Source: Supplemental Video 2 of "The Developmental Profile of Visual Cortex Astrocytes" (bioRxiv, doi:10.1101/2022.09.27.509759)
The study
The authors examine astrocytes in layer 5 of mouse visual cortex at postnatal days 3-30, measuring their electrical properties, shape, gap-junction coupling and spontaneous calcium activity to see how each relates to age.

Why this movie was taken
It is the postnatal day 8 example of spontaneous calcium activity; a postnatal day 22 cell is shown in a companion movie. The cell is in an acute brain slice from a C57BL/6J mouse, with no stimulus described. It was identified with the red astrocyte dye SR101, patched, and filled through the pipette with Fluo-5F, a green dye whose fluorescence rises with calcium. Two-photon imaging, 930 nm, one focal plane. Single panel; the dark blue, purple, orange and white colours appear to be a false-colour intensity scale, but neither its meaning nor the displayed channel is explained. 316 frames; the figure legend gives 150 s (about 0.5 s per frame), although the Methods say 180 s. No clock or scale bar.

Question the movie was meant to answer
Does calcium change spontaneously in this young astrocyte, and if so where, how often, for how long, and how do different parts of the cell compare over time?

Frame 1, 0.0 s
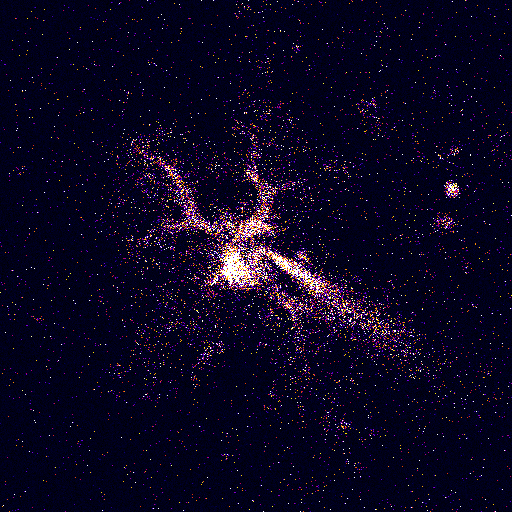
This is a postnatal day 8 astrocyte in layer 5 of mouse visual cortex, at an age when astrocytes are still elaborating their arbors and coupling to neighbours through gap junctions. A soma gives rise to a few thick branches, which divide into fine processes that meet synapses and vessels. In astrocytes generally, calcium rises when IP3 receptors release it from the endoplasmic reticulum or when it enters across the plasma membrane, often locally within a process; pumps then clear it. With no stimulus described, the recording asks whether such events arise spontaneously, and whether soma and branches act together or separately.

Fluo-5F has already spread from the pipette into the soma and several branches, which fork and thin into a faint haze of processes, probably too fine to resolve. The soma is brightest on one side, but thickness, dye load and calcium all contribute, so a single frame cannot show that calcium is raised there. The straight, bright shaft that widens and fades away from the soma may be the dye-filled pipette rather than a process. A few isolated spots beyond the arbor could be out-of-plane branches crossing the focal plane, or leaked dye. This frame is therefore the starting reference, not evidence of an event.

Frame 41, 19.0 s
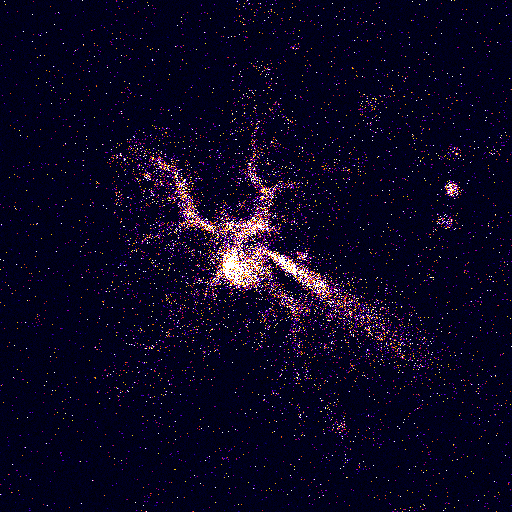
The astrocyte is already running local calcium rises, while its soma stays steady. The main branch opposite the one with the side twig fills at its base and middle from about 8 s, peaks near 11 s roughly two-thirds above its starting level, and recovers by 15-16 s. The thin process below it roughly doubles at nearly the same time, and the same branch is beginning to rise again by 19 s. The branch bearing the side twig and the soma change by only a few percent, so this rise has a local source. Release from endoplasmic reticulum through IP3 receptors, followed by pumping, could probably produce a rise of 4-5 s, though membrane entry is also possible.

Beyond the side twig, a small patch brightens two- to threefold from about 3 to 10 s, then returns to baseline, which fits a rise confined to a fine process. A faint process between the diffuse haze and the branch below the soma is bright at the start and fades within about 8 s. The isolated spots and the dye-filled shaft stay steady, so focus or general brightness does not explain these changes.

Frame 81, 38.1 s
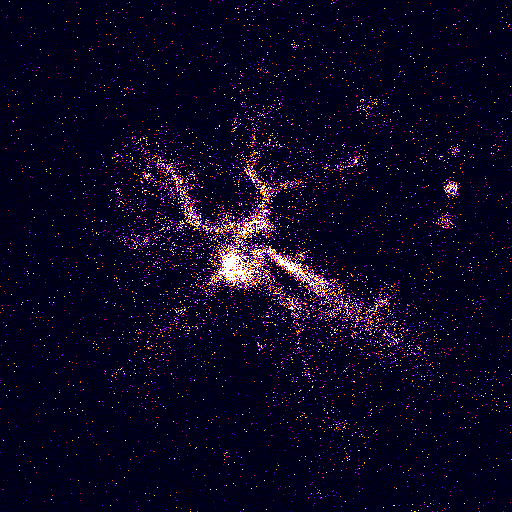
The astrocyte's opposite main branch now cycles, with calcium rising at intervals of about 10 s, while the soma takes no clear part. After its peak near 11 s, the branch peaks again at about 20.5 and 31 s, each time roughly half above the level between rises. The thin process below it follows about a second later and roughly doubles, and a fork near its outer end brightens most around 33 s. A regular pace within one branch suggests a local cycle of release through IP3 receptors, clearance and store refilling, though a repeated outside input remains possible.

Other fine processes act on their own schedule. The beaded process below the soma brightens for 2-3 s near 24 s. The patch beyond the side twig, active in the first 10 s, rises again from about 33 s and is clearer at 38 s, so it is a recurring site. A stretch between the diffuse haze and the soma brightens near 37 s, and a short patch beside the far part of the presumed pipette stands out by 38 s. The branch bearing the side twig shows only a slight, brief rise at its bend near 34 s. These sites do not peak together and no rise crosses the soma, which suggests separate sources. Fluo-5F cannot tell release from entry.

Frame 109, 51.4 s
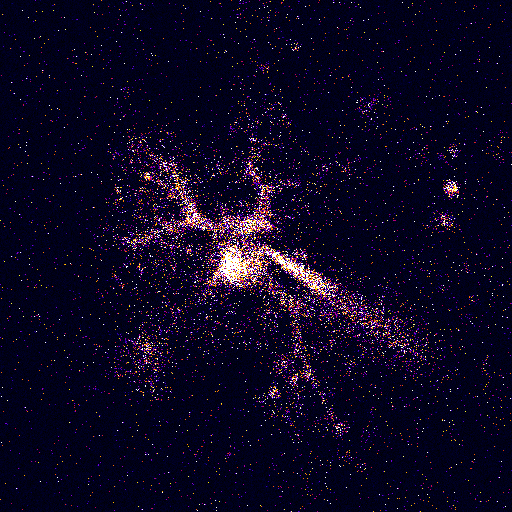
The astrocyte's processes now carry calcium rises that spread along branches yet stop short of the soma. From the patch beyond the side twig, Fluo-5F signal extends inward by 40-42 s, linking it to the parent branch; the outer part then fades first, and the twig is dim by 47 s. The patch beside the presumed pipette was also not isolated: over about 4 s, signal shifts outward along a fine process, then weakens.

On the opposite side, the process that brightened near 32 s does so again, distally by 49 s and back to its main branch by 51 s. A branched, beaded process below the soma and a separate diffuse territory light up at 51 s; whether they last is still open.

Regenerative release through IP3 receptors, each site triggering the next, could probably carry such spread, though diffusion or calcium entry may contribute. The soma's steady signal suggests rises dissipate in its larger volume or fail to trigger release there.

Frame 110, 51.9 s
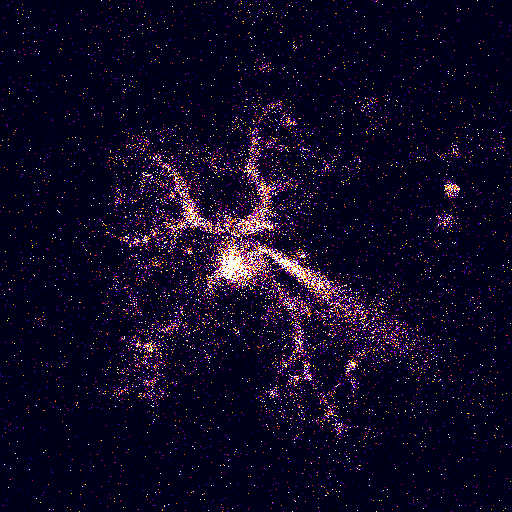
The astrocyte's calcium activity is now widespread, with processes on several sides of the soma raised together within about half a second. The branched process below the soma, open at 51 s, persists and strengthens along its length, and a short neighbouring process near the presumed pipette newly lights up. The two main branches are joining: the opposite one brightens at its base and middle, and the outer half of the one bearing the side twig, from bend to tip, rises well above its level a frame earlier. The diffuse territory resolves into fine branches with a thin stretch pointing toward the soma, so calling it separate was probably wrong; it is likely part of this cell's arbor.

Such near-synchrony is hard to explain by one wave diffusing between distant branches. A shared trigger, such as transmitter reaching many processes or a common rise in IP3, is more likely, but untested here. A slight focus shift could sharpen several processes at once, so persistence matters. The soma shows no clear rise, although its brightest part is near display saturation and could hide a small one.

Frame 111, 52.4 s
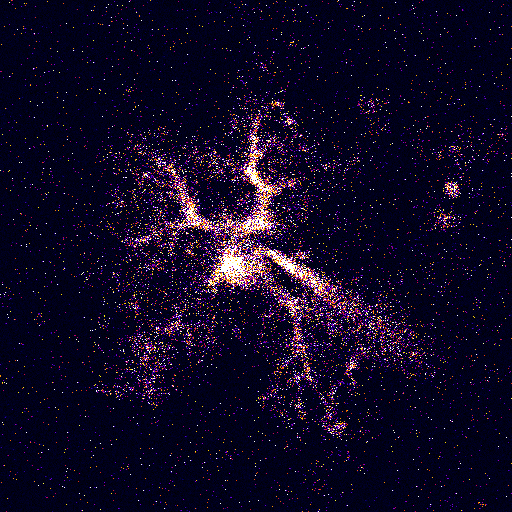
The astrocyte's calcium rise is now filling its thicker compartments, within about a second of its start in the fine processes. The main branch bearing the side twig brightens most from bend to tip, to three or four times its earlier level, while its base gains only about a third and the twig about doubles. The rise in this branch therefore leads in its outer half and is reaching the base second. The opposite main branch also keeps filling at its base. Below the soma, the branched process stays raised and its proximal stretch strengthens, making a more continuous link to the cell body. The diffuse territory persists near its peak.

Persistence over three frames weakens focus shift as the explanation, and the steady presumed pipette argues against a general gain in brightness. Near-simultaneous filling of the stretch from bend to tip suggests recruitment of local release sites, probably through IP3 receptors, rather than simple diffusion from one end.

The stub beside the soma looks brighter, but the soma itself has not changed, and one frame is not enough to tell.

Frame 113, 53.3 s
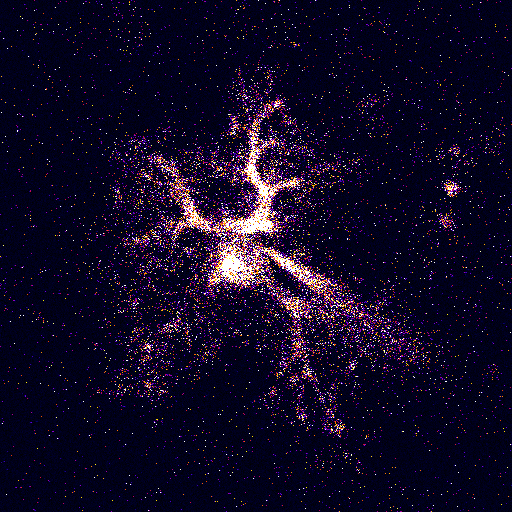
The astrocyte's calcium rise is now strongest in one main branch while some fine processes that rose earlier begin to recover. In the branch bearing the side twig, the bright zones join into a continuous band by 53.3 s, and the base has gained about three-quarters over its level before the event. The twig strengthens over both frames, and fine offshoots near the branch tip become clearer at 53.3 s, so calcium is probably spreading outward as well as inward from the outer half. Regenerative release from endoplasmic reticulum could produce this filling.

The opposite main branch takes part too, its base brightening by about half since just before the event. Because it was already active, its proportional gain is smaller. Meanwhile, the diffuse territory weakens and the short process near the presumed pipette starts to fade, consistent with clearance by pumps. The branched process below the soma stays raised, most clearly near its proximal bend.

The soma is only now edging above its earlier level, with its dimmer side and rim brighter by about a tenth. If this is real, the soma lags the branch by a second or more.

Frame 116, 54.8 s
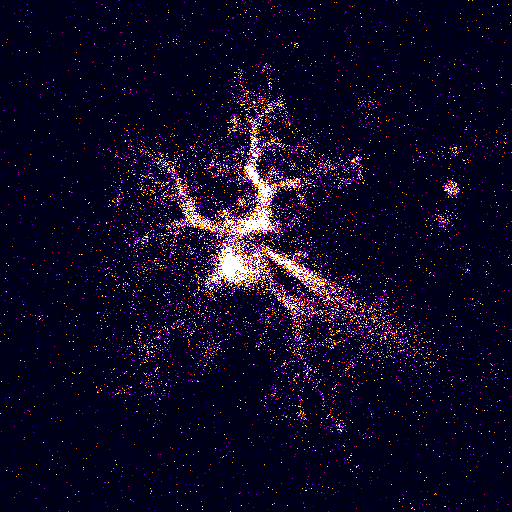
The astrocyte's soma has now joined the calcium rise, about 2 s after the main branch bearing the side twig. Between 53.3 and 54.8 s its dimmer side gains about a fifth over the level before the event and its stub nearly half, while the saturated core spreads. The rise is clear, though saturation hides its full size. In adult mouse somatosensory cortex, sensory-evoked rises begin in the arbor and reach the soma once roughly 23% of it is active [PMC11649242]. The order here, fine processes, then branches, then soma, fits such integration, though this younger, unstimulated cell may differ.

The branch bearing the side twig is just past its peak, its bend and base slightly weaker than at 53.8 s, so pumps may be beginning to outpace release. The opposite branch remains raised near its own peak.

Beyond the twig, the earlier active patch rises again, with signal extending outward to a distinct end by 54.8 s. Meanwhile the branched process below the soma loses signal distally and the diffuse territory keeps fading. Neighbouring compartments are therefore in different phases of one event.

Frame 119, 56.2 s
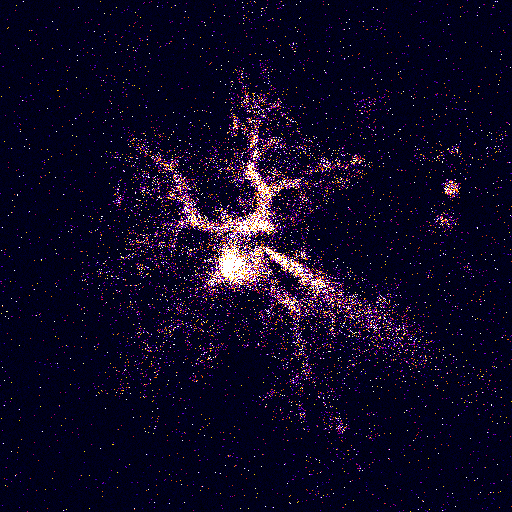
The astrocyte is now clearing calcium from the main branch bearing the side twig, while its soma lags behind. Fluo-5F signal at the bend falls from 55.2 s and the saturated base breaks up by 56.2 s, about 4 s after this branch began to rise. Fluo-5F binds calcium weakly and releases it quickly, so the decline probably reflects pumps returning calcium to the endoplasmic reticulum or exporting it, as IP3 receptors close. The opposite main branch falls over the same second. The presumed pipette only slips back to its level before the event, so loss of focus is an unlikely cause.

The soma stays near its peak through 56.2 s, in its core and on its dimmer side. This plateau confirms the delayed somatic rise, although saturation still obscures its height.

The patch beyond the twig remains high as its parent branch fades, and the process below the soma keeps signal near its proximal bend. Recovery therefore still differs between compartments.

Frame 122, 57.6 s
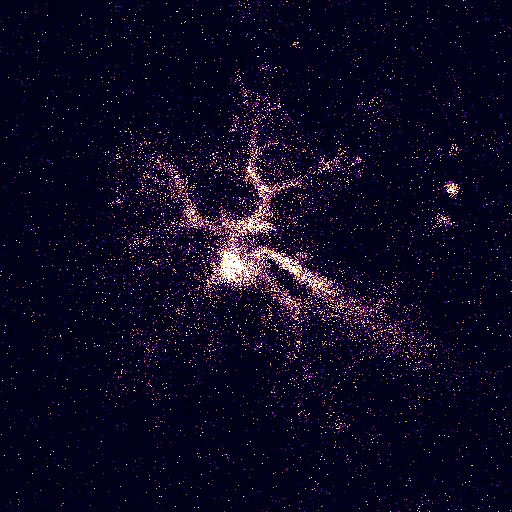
The astrocyte is now recovering across most of its arbor, and its soma is beginning to follow. The branch bearing the side twig dims and narrows further by 57.6 s, its base becoming patchy instead of filled, while the twig thins to a faint strand. The opposite main branch is back to its level before the event. Below the soma, the process loses signal mainly in its distal beaded part and keeps some near the proximal bend. The soma declines from about 56.7 s, in the core, dimmer side and stub together.

Two outer sites run late: the patch beyond the twig is only starting to weaken, and the patch beside the far part of the presumed pipette, also active near 38 s, rises to a peak around 57 s. Late recruitment of outer sites fits spread through the arbor, or separate local triggers.

The presumed pipette is as bright as before, so focus loss or bleaching is unlikely to explain the fading. Pumps are probably outpacing release in most compartments, about 6 s after the widespread onset. The soma's lag could reflect its later rise, or slower clearance because it has less membrane for its volume.

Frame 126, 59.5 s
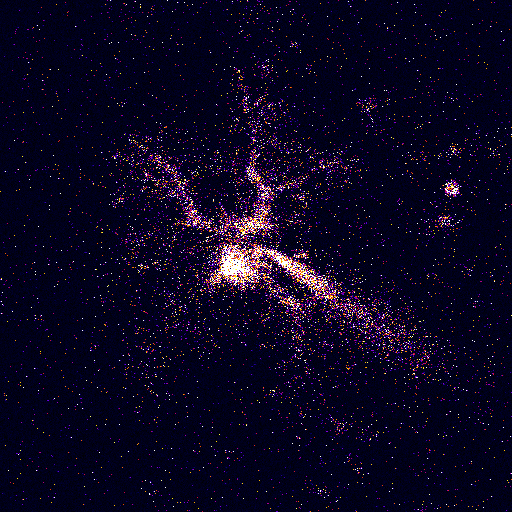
The astrocyte has cleared most of the event's calcium, nearly 8 s after the widespread onset. The base of the branch bearing the side twig is back at its level before the event by 59.5 s, while the bend and tip keep a little extra and the twig becomes discontinuous. The patch beyond it, the last large site to peak, sinks into the haze. Below the soma, the distal process is back to its earlier level, and the proximal bend keeps some signal, perhaps because release lingers there.

The soma falls steadily through 58-59 s and reaches its earlier level by 59.5 s. Its transient thus lasted about 4-5 s, much like that of the branch, but started and ended 1-2 s later.

The presumed pipette stays bright, which argues against a general loss of signal. Pumps probably still outpace release, and no new wave replaces the fading one. IP3 receptors may be temporarily inactivated after the rise, or their trigger may have ended; Fluo-5F cannot distinguish these.

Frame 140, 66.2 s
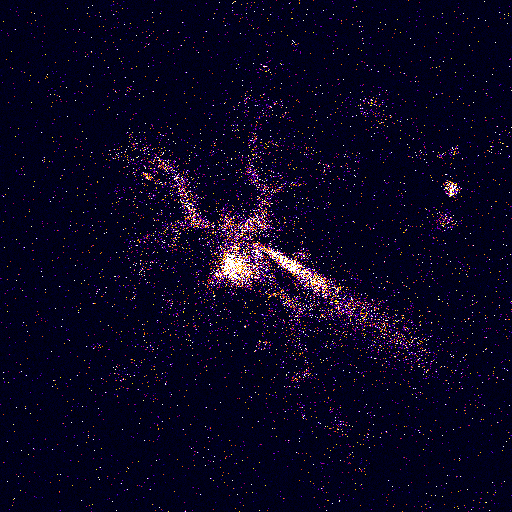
The astrocyte's calcium has now fallen below its level before the event in much of the cell. By 64-66 s the soma's rim is nearly a fifth dimmer than just before the widespread rise, its saturated core about a tenth, and the base of the branch bearing the side twig more than a quarter; the bend below the soma and the stub also undershoot. The presumed pipette and isolated spots stay within about 5%, which argues against bleaching or a general loss of signal, though a slight local focus change is possible. Probably pumps remain driven by the recent rise while depleted stores release less, so resting calcium settles lower for a time.

The opposite main branch behaves differently: it fills modestly around 63-64 s, then partly fades as the thin process below it becomes more distinct at 65-66 s. This pair also rose near 11, 21, 31 and 52 s, so it recovers its excitability soonest, perhaps as its own stores refill and IP3 receptors recover.

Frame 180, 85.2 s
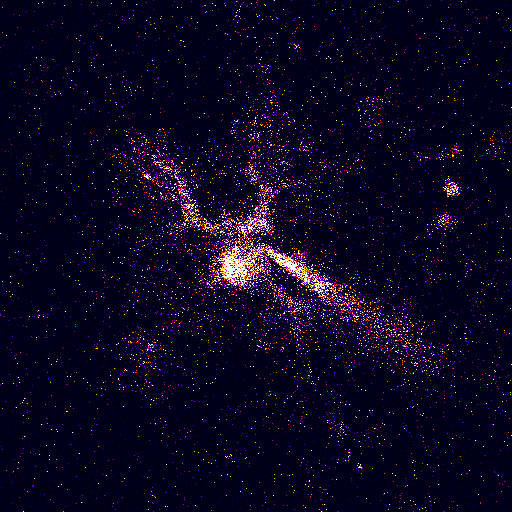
The astrocyte has returned to local activity, with no second cell-wide rise. The opposite main branch and the thin process below it are still modestly raised at 69.5 s, which supports the faint rise left open in the last note. Both fall to their lowest level so far by about 75.7 s and stay low until 81.9 s, then the branch refills from base to outer fork from about 83 s and is bright at 85.2 s. The branch bearing the side twig changes little meanwhile, so the two probably have independent calcium sources. Refilled stores and recovered IP3 receptors could permit this repeat rise.

Elsewhere, the far end of the process below the soma brightens briefly at 69.5 s. The diffuse territory, quiet since the widespread event, becomes active again from about 82 s, when its inner patch brightens two- to fourfold.

The soma and the bases of the branches climb slowly out of their undershoot but remain below the level before the event at 85.2 s. Recovery over some 20 s fits gradual restoration of resting calcium, and would not be expected if bleaching had caused the dip. The presumed pipette stays steady.

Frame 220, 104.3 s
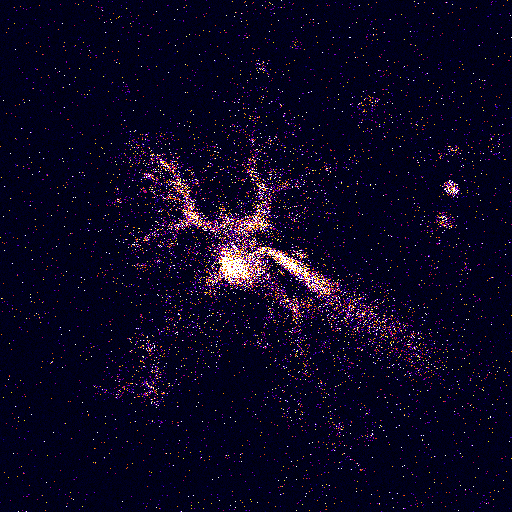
The astrocyte is again running local calcium events, strongest in the opposite main branch, with no cell-wide rise. The filling seen there at 85.2 s peaks near 87 s and is gone by 92-95 s. The branch then refills along its length from about 100 s, peaks near 102-103 s, and signal spreads outward into the thin process below it by 104.3 s. Its peaks near 11, 21, 31, 54, 64, 87 and 103 s began about 10 s apart and are now up to 23 s apart, so the site recurs but not at a fixed rhythm. Store refilling and IP3 receptor recovery could set such a pace, as could a repeated outside input.

The diffuse territory follows its own course: its patch strengthens to about 95 s, then signal reaches a distal branch by 96-98 s and persists there as the patch fades. Below the soma, the far end of the thin process brightens two- to threefold near 98.6 s, and its shaft nearer the soma follows by about 101 s, suggesting inward spread. The branch bearing the side twig fills only slightly near 88.6 s, and the soma shows no matching rise, so these compartments still act largely independently.

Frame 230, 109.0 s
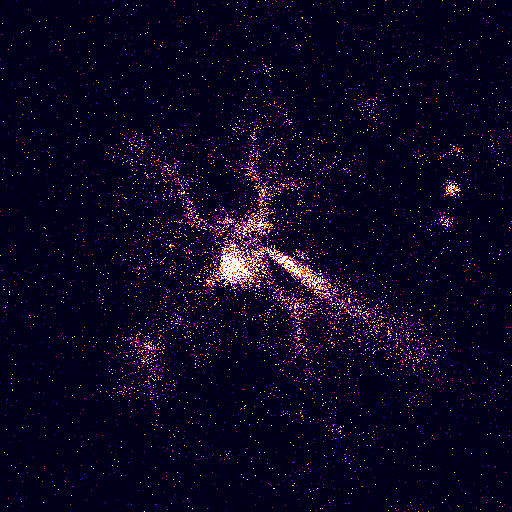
The astrocyte is ending the latest rise in its opposite main branch while its other processes follow separate courses. The thin process below that branch peaks near 105 s, about 2 s after its parent, and the two then fall together, both near half by 106.7 s and sparse by 109 s. The branch was thus filled for roughly 6 s. The late peak of the thin process fits calcium, or IP3, spreading into it from the parent, and its loss at the same time gives no sign of faster clearance in the thinner process.

In the diffuse territory, the patch nearer the soma strengthens strongly from about 104 s and peaks near 107-108 s, while the distal branch stays raised and only begins to weaken by 109 s. This follows the opposite order, patch then distal branch, near 95-98 s, so release sites here can probably fire in either order. Below the soma, the stretch beyond the bend looks clearer at 109 s, and the outer half of the branch bearing the side twig is creeping up. The soma and presumed pipette are steady, so these are local changes rather than a general loss of signal.

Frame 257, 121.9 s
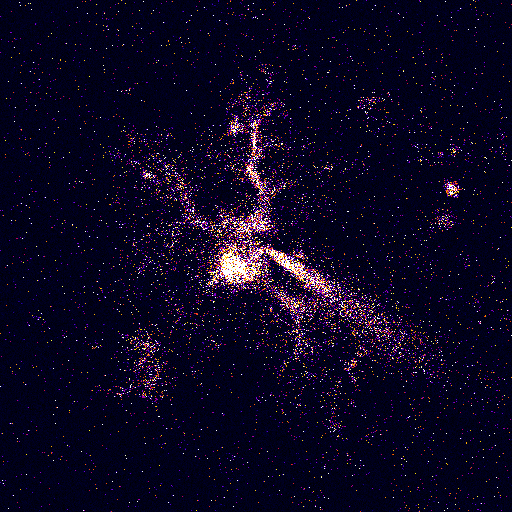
The astrocyte is starting a new rise in the branch bearing the side twig, clearly led by its outermost part. A spot beside the branch tip brightens briefly near 112 s, then strongly at 120 s together with the stretch from tip to bend, and all strengthen by 121.9 s, with fine offshoots around the tip. The base and side twig rise little. In the larger rise near 52 s this spot lagged behind the bend and tip, so the branch probably has several release sites, any of which can lead.

Other processes become active at nearly the same time: the process below the soma is clearer beyond its bend at 120 s, and a short process beside the far part of the presumed pipette reappears from about 119 s. A shared trigger is possible, but the opposite main branch, modestly filled from about 115 to 120 s, is instead fading.

In the diffuse territory, signal passes from the patch to the stretch pointing toward the soma, which peaks near 113 s as the patch fades, so spread here can run inward. A nearby process, last seen in the widespread event, lights up at the same moment. The patch then refills from about 117 s while the distal branch stays raised throughout. The soma's dimmer side is up to a tenth brighter by 121.9 s, too little yet to interpret.

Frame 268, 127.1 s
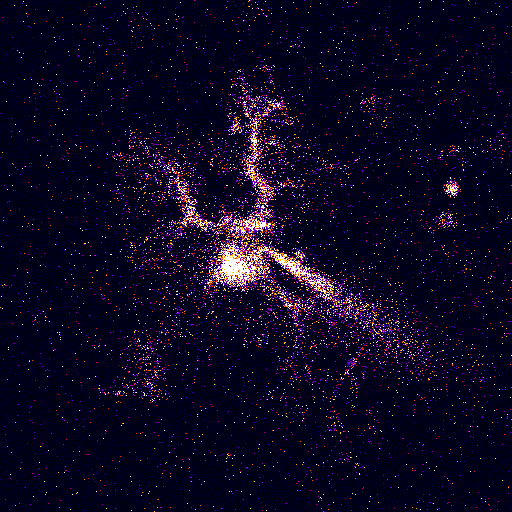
The astrocyte now has calcium raised in both main branches at once. In the branch bearing the side twig, the rise that began in the outer half moves both ways: the fine offshoots at the tip become more distinct by 124.8 s while the spot beside them stays raised, and the stretch between bend and base fills by 127.1 s. The tip offshoots come close to their strength near 52 s, but bend and base remain much weaker.

The opposite main branch, fading at 121.9 s, refills midway along by 123.8 s and then to its base, which is strongest at 126-127 s. This inward order suggests local release recruiting neighbouring sites. It comes only about 8 s after the modest filling near 119 s, so this branch's intervals remain irregular.

The process below the soma stays raised beyond its bend until about 125 s, then loses signal, and the inner patch of the diffuse territory thins. This opposite timing argues against a focus shift or a uniform cell-wide trigger; the overlap of the two main branches could be coincidence or a partly shared input.

The soma brightens slowly, its dimmer side up nearly a fifth since about 114 s, without any step like the one near 54 s. A slow rise in resting calcium is possible, but saturation and slight focus drift make it uncertain.

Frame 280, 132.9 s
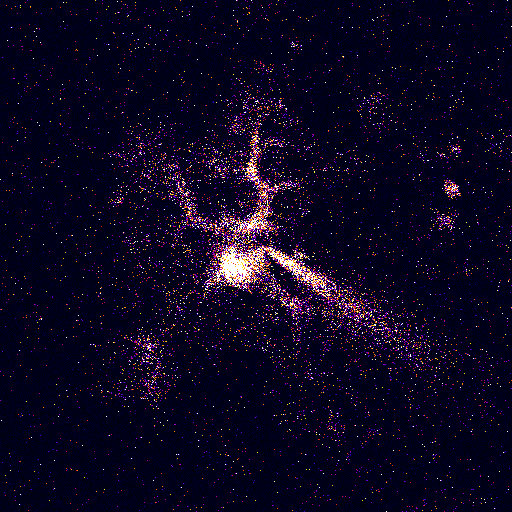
The astrocyte's two main branches now part ways: the opposite one recovers while the branch bearing the side twig moves its activity inward. The opposite branch thins from 128 s and is sparse by 132.9 s, about 6 s after its peak, matching the clearance time of its earlier rise. In the other branch, the offshoots and spot at the tip fade by 131.9 s while the bend strengthens at 131.9-132.9 s and the side twig becomes more continuous. Pumps are probably clearing the outer half as release sites near the bend take over, so this rise, unlike the one near 52 s, is strongest at the bend only late. A tuft of fine processes beside the bend, between the two main branches, also lights up from about 130 s, several-fold above its resting haze, and was otherwise clear only in the widespread event.

Below the soma, the distal process fades and the proximal bend holds its level. The diffuse territory regains its inner patch while its distal part weakens only slightly. These arbors thus shift in different ways, which favours local sources.

The soma keeps brightening gradually, its dimmer side now about a quarter above its level near 114 s, while the presumed pipette stays steady. The gain is too slow for a transient of the kind seen near 54 s, and may be a creeping rise in resting calcium or a small focus change.

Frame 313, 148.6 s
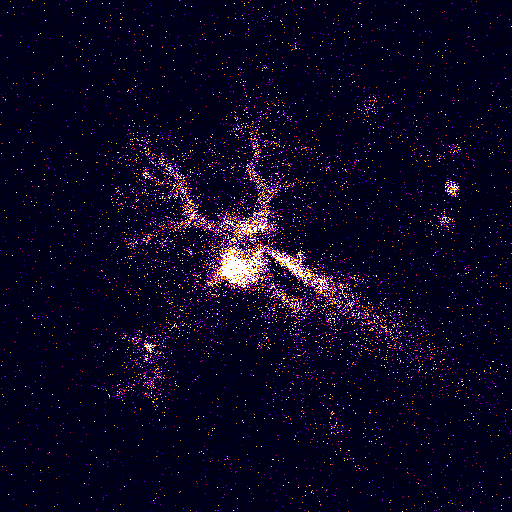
The astrocyte ends the interval still running local calcium events, with the lead passing back to its opposite main branch. After the bend brightening at 132.9 s weakens, the branch bearing the side twig refills by 141 s, modestly along with its twig. Signal then reaches fine processes beyond its tip at 143-146 s, before the outer half fades by 148.6 s; the tuft between the main branches fades with it. The opposite branch fills modestly at 138-142 s, thins at 143-144 s, then refills to its outer forks by 147-148 s. The thin process below it brightens together with or slightly after it, so the parent probably leads.

A long, thin process beside the far part of the presumed pipette appears by 138.1 s, and the patch nearer the pipette peaks near 140.5 s as the process fades. That is the reverse of 38-41 s, when the patch led, so this fine process can carry a rise in either direction. The bend below the soma strengthens to about 141 s. The diffuse territory dims at 140-141 s, then regains signal, with a bright focal point by 148.6 s.

These divergent courses fit separate release sites, each refilling and recovering at its own pace. The soma stops brightening by about 140 s, its dimmer side some 40% above its level near 114 s. It shows no discrete event, though saturation could hide a small one.

